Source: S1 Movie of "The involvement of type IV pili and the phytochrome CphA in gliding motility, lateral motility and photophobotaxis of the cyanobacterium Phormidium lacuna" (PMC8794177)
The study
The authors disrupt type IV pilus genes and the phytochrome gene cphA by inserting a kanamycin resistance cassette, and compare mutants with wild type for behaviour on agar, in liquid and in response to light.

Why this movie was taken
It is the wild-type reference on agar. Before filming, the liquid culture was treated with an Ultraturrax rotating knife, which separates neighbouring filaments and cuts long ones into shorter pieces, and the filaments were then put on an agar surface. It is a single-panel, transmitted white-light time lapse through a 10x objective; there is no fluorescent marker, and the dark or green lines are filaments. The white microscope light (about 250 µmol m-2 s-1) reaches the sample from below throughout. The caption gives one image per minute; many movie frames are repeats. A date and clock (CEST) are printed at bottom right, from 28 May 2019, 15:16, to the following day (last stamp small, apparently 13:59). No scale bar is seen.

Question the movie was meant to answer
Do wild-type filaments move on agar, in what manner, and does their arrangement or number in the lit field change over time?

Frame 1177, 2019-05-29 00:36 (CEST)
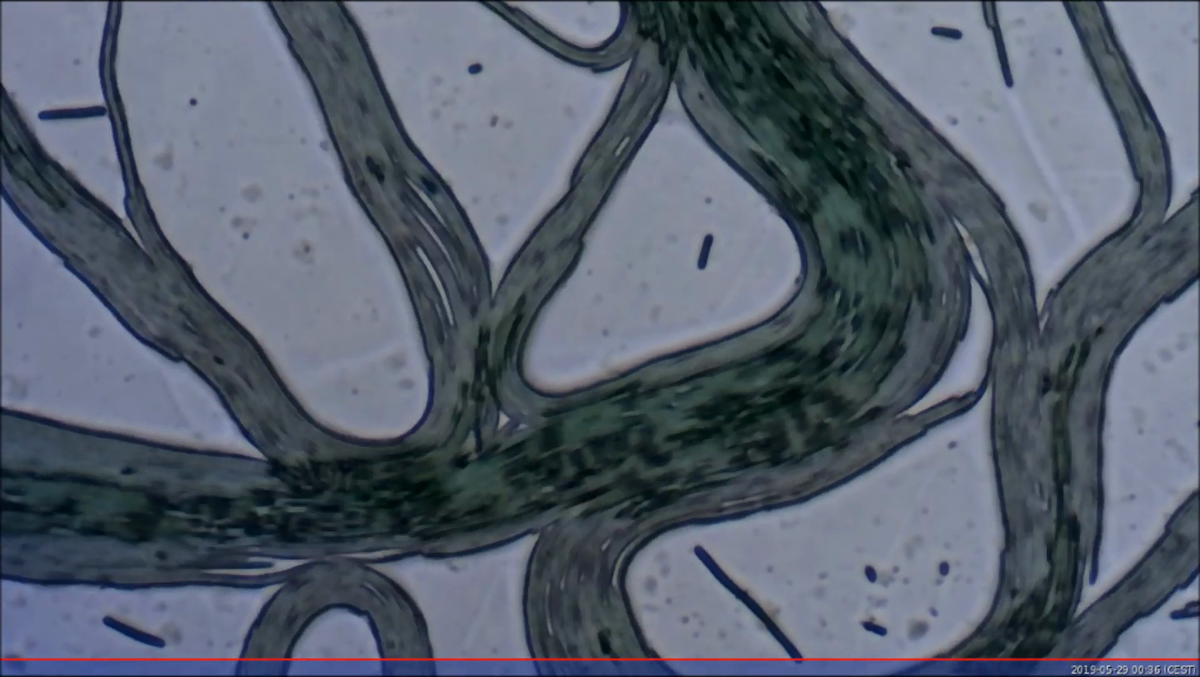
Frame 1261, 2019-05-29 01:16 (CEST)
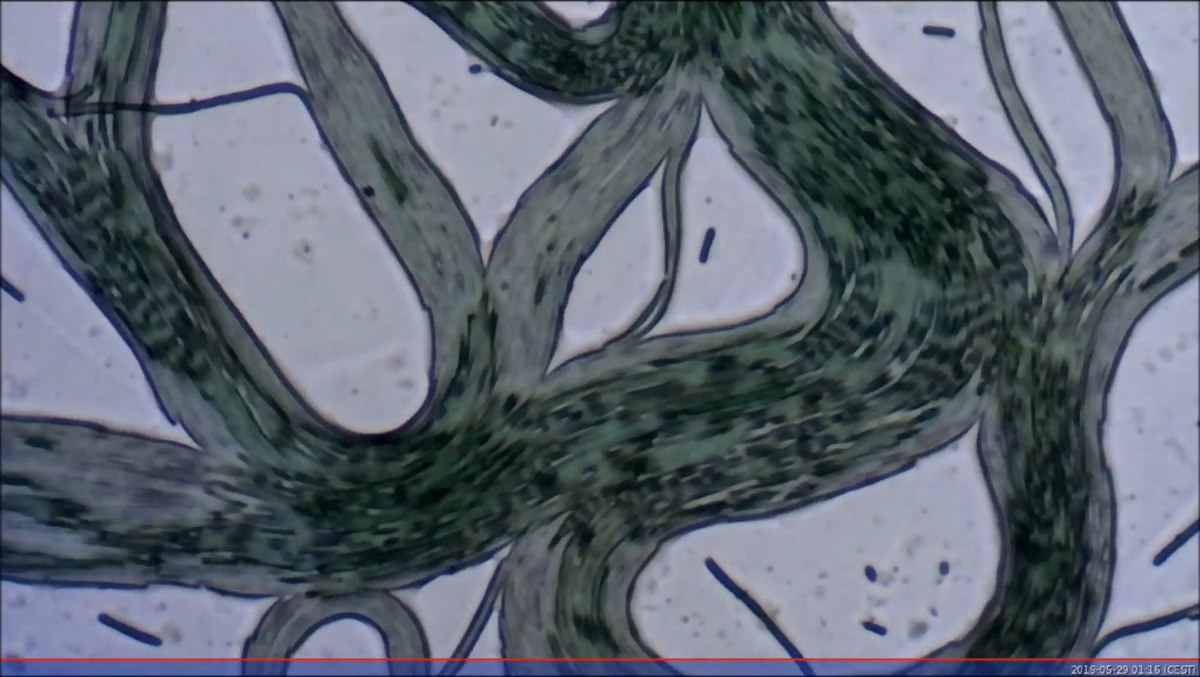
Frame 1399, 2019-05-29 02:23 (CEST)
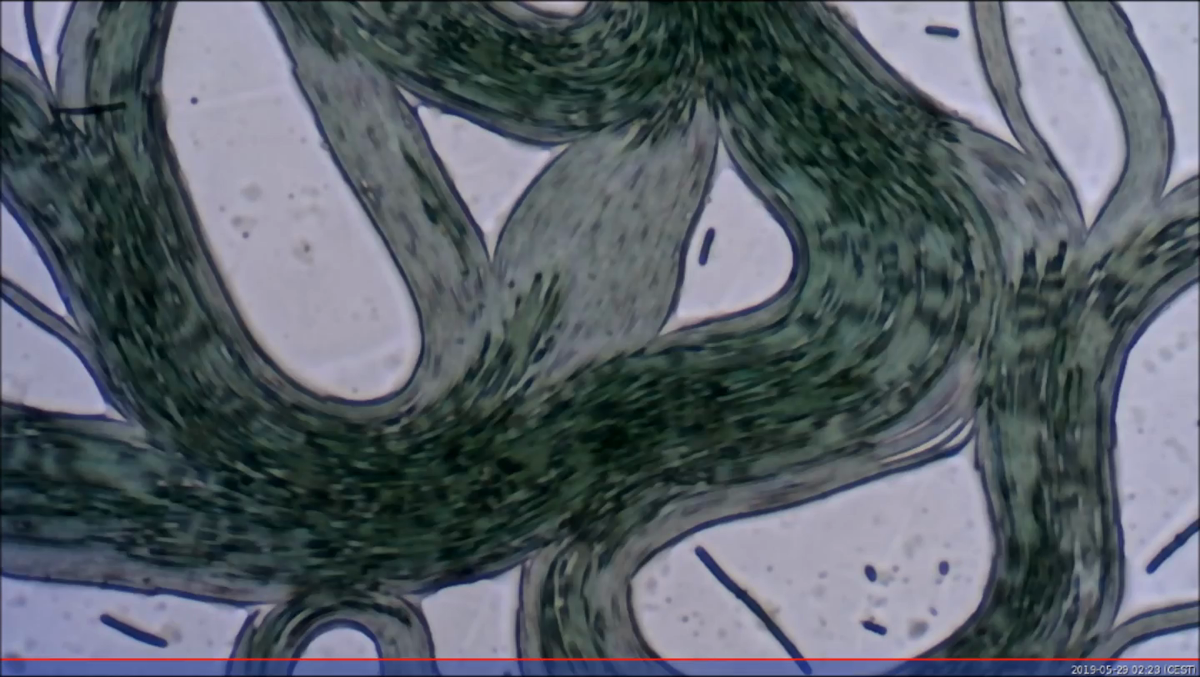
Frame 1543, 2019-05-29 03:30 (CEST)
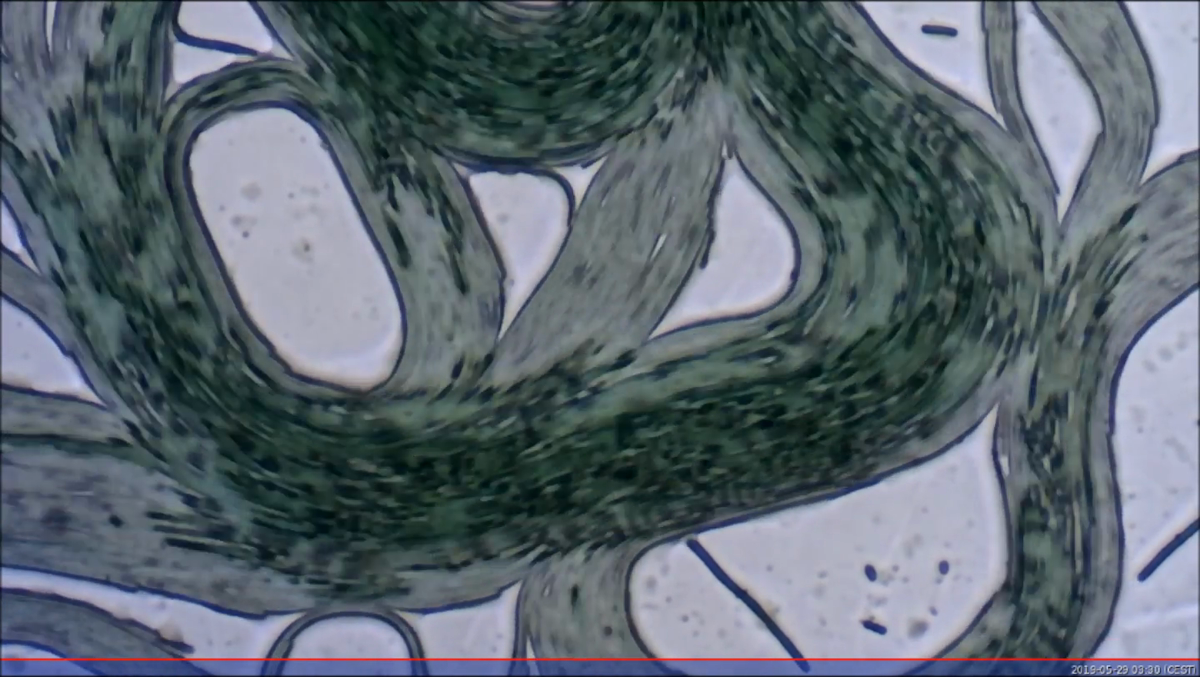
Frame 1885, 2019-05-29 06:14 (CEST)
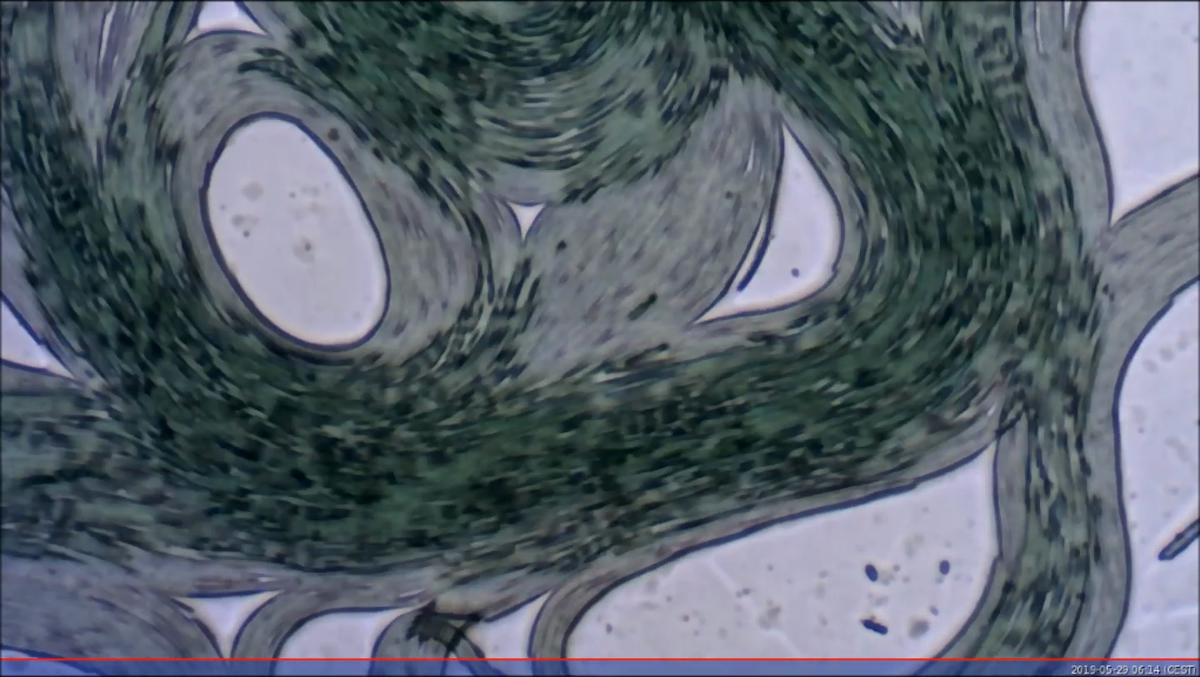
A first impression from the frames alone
Transverse, ladder-like bands appear across streams whose trichomes run lengthwise. In several crowded stretches the dark texture is a row of short bars lying across the stream, not the usual streaks along it. The notes explain darkness only as stacked parallel filaments, which should give lengthwise streaks. Possible causes are an upper layer crossing at right angles, filament ends held in register, periodic buckling of a compressed sheet, or ripple-like density waves from opposing reversing traffic. Buckling or rippling would mean that gliding builds up lengthwise stress in the bundle. Video compression and moiré between layers must be excluded first.

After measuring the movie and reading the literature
Ladder-like bars across crowded streams of gliding filaments
Inside crowded streams of gliding cyanobacterial filaments, short-lived rows of dark bars sometimes form across the stream, about two to three filament widths apart; the bars are really in the picture, but this film cannot tell whether they are a physical ripple or an optical effect of overlapping layers.

Phormidium lacuna filaments gliding on agar gather into streams. The first reader saw rows of short bars lying across some crowded streams. The bars are there. In 11 of 11 ladders that I picked by eye, from about five sites in one movie, the bars run straight across the strip better than in a scrambled control. Even spacing is shown in 7 of 11; one is irregular and three have too few bars to judge. Spacing is 10-25 px, median 19, two to three filament widths. The bars are rare: 3 of 141 random strips passed an automatic test, and a whole-movie filter found fewer transverse than oblique hits. Because they tilt with the stream and vary in spacing, compression blocks are unlikely.

The cause could not be tested properly. There is no depth information, and samples 2.4 min apart alias any motion. I had thought that bars are extra darkness on a double layer. Repeated on all ladders, that holds in only 3 of 11, all in the left arm early on; in the other 8 the light gaps are close to the lightest bundle nearby. Colour splits the same way: 8 of 11 are more neutral than layer depth, as refraction would be, and 3 of 11 have the colour of added layers. The ladders may be of two kinds.

Two readings are level at about 30% each. One is refraction at wet and dry pockets or a shallow ripple in an overlap; no liquid or height was seen. The other is an optical beat between two sheets crossing at a small angle. Neighbouring flanks differ by 0-13 degrees, and only 1 of 11 reaches the angle required; visible modulation of single sheets is 0.06-0.21 where 0.50-0.76 is needed for a beat by absorption. But flanks are a proxy, blur hides fine lines, and filaments act as lenses, so it stands.

Buckling under gliding stress is less likely. With values from related species, a wrinkle this short needs over ten micronewtons per filament, hundreds of times the thrust of a short filament; stiffness here is unmeasured. Crosswise filaments remain possible for the three pigmented ladders.

Repetition is untestable: the two other movies opened show liquid. The paper mentions occasional second layers but no bars, and Fig 1 shows only lengthwise streaks. My searches found no report of such bars in gliding cyanobacteria. What is new is the description alone. Fast imaging with a focus series would decide.

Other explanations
1) Moire or lens beat between two packed sheets crossing at a small angle, 30%, level with the favoured one. For: gives bars across the stream, chirp and fast change; streams merge at angles; neutral colour also suits lensing. Against: lines on the two flanks differ by 0-13 degrees (median 6), and only 1 of 11 ladders (1401: 12 against about 10) reaches the angle needed for a 4 px pitch at its spacing; flanks are only a proxy for the layers. Single sheets show fine modulation of 0.06-0.21 (4 patches) where an absorption beat needs 0.50-0.76, but blur hides fine lines, so the true value is unknown.
2) Extra or crosswise filament material, including short filaments lying across, 15%. For: layer-like colour in 3 of 11. Against: neutral in 8 of 11; bars (15-31 px) are shorter than all 8 isolated filaments measured.
3) Out-of-plane buckling from gliding stress, 10%. With stiffness and thrust of other species (PMC11178357) a 10-25 um wrinkle needs 13-79 uN per filament against 0.05 uN from a 50 um filament. Stiffness of P. lacuna and the scale are not measured here.
4) Filament ends in register, or density ripples of reversing traffic, 10%. Spacing is below the shortest isolated length; travel untestable.
5) Compression or resampling, 2%. Other or a mixture (early left-arm and later ladders may differ in kind), 3%.

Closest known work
Nearest opened: PMC8794177 (source): second layers in P. lacuna bundles, in this very movie; what is left as new is only the description of transverse bars in 11 hand-picked places. Also opened, in passages: PMC4284469 (Phormidium sp. KS bundles and spirals; no cross-bands found); PMC8365994 (Pseudanabaena clusters with stacked layers and a filament cover across the tip of a comet; crosswise filaments at a front, not periodic bars); PMC11178357 (in-plane self-buckling of single filaments at about 150 um; a much longer scale); PMC11578882 (reticulate bundles); PMC10581220 (Leptolyngbya bundles and clusters). Abstract only: PMC3459850 (Myxococcus travelling ripples; ours cannot be shown to travel), PMC10019763 (perpendicular second layer in myoblasts), PMC12286601 (reversals and plectonemes).

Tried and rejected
Gabor scan: no excess over oblique controls; used only to show rarity. FFT and autocorrelation on short strips: unstable, peaks -0.28 to 0.43, so spacing is from minima and the pattern is at best quasi-periodic. Kymograph: not attempted; typical 5-15 um/min over 2.4 min is about one period or more, so motion is aliased. Spacing against bar length: not significant. Double-layer claim from one frame (1091): failed in 8 of 11 when repeated. Colour: 8 of 11 neutral, 3 of 11 layer-like; gamma and chroma subsampling unknown. Flank angle as a moire test: mostly too small, but only a proxy. Filament pitch in single sheets: not resolved.

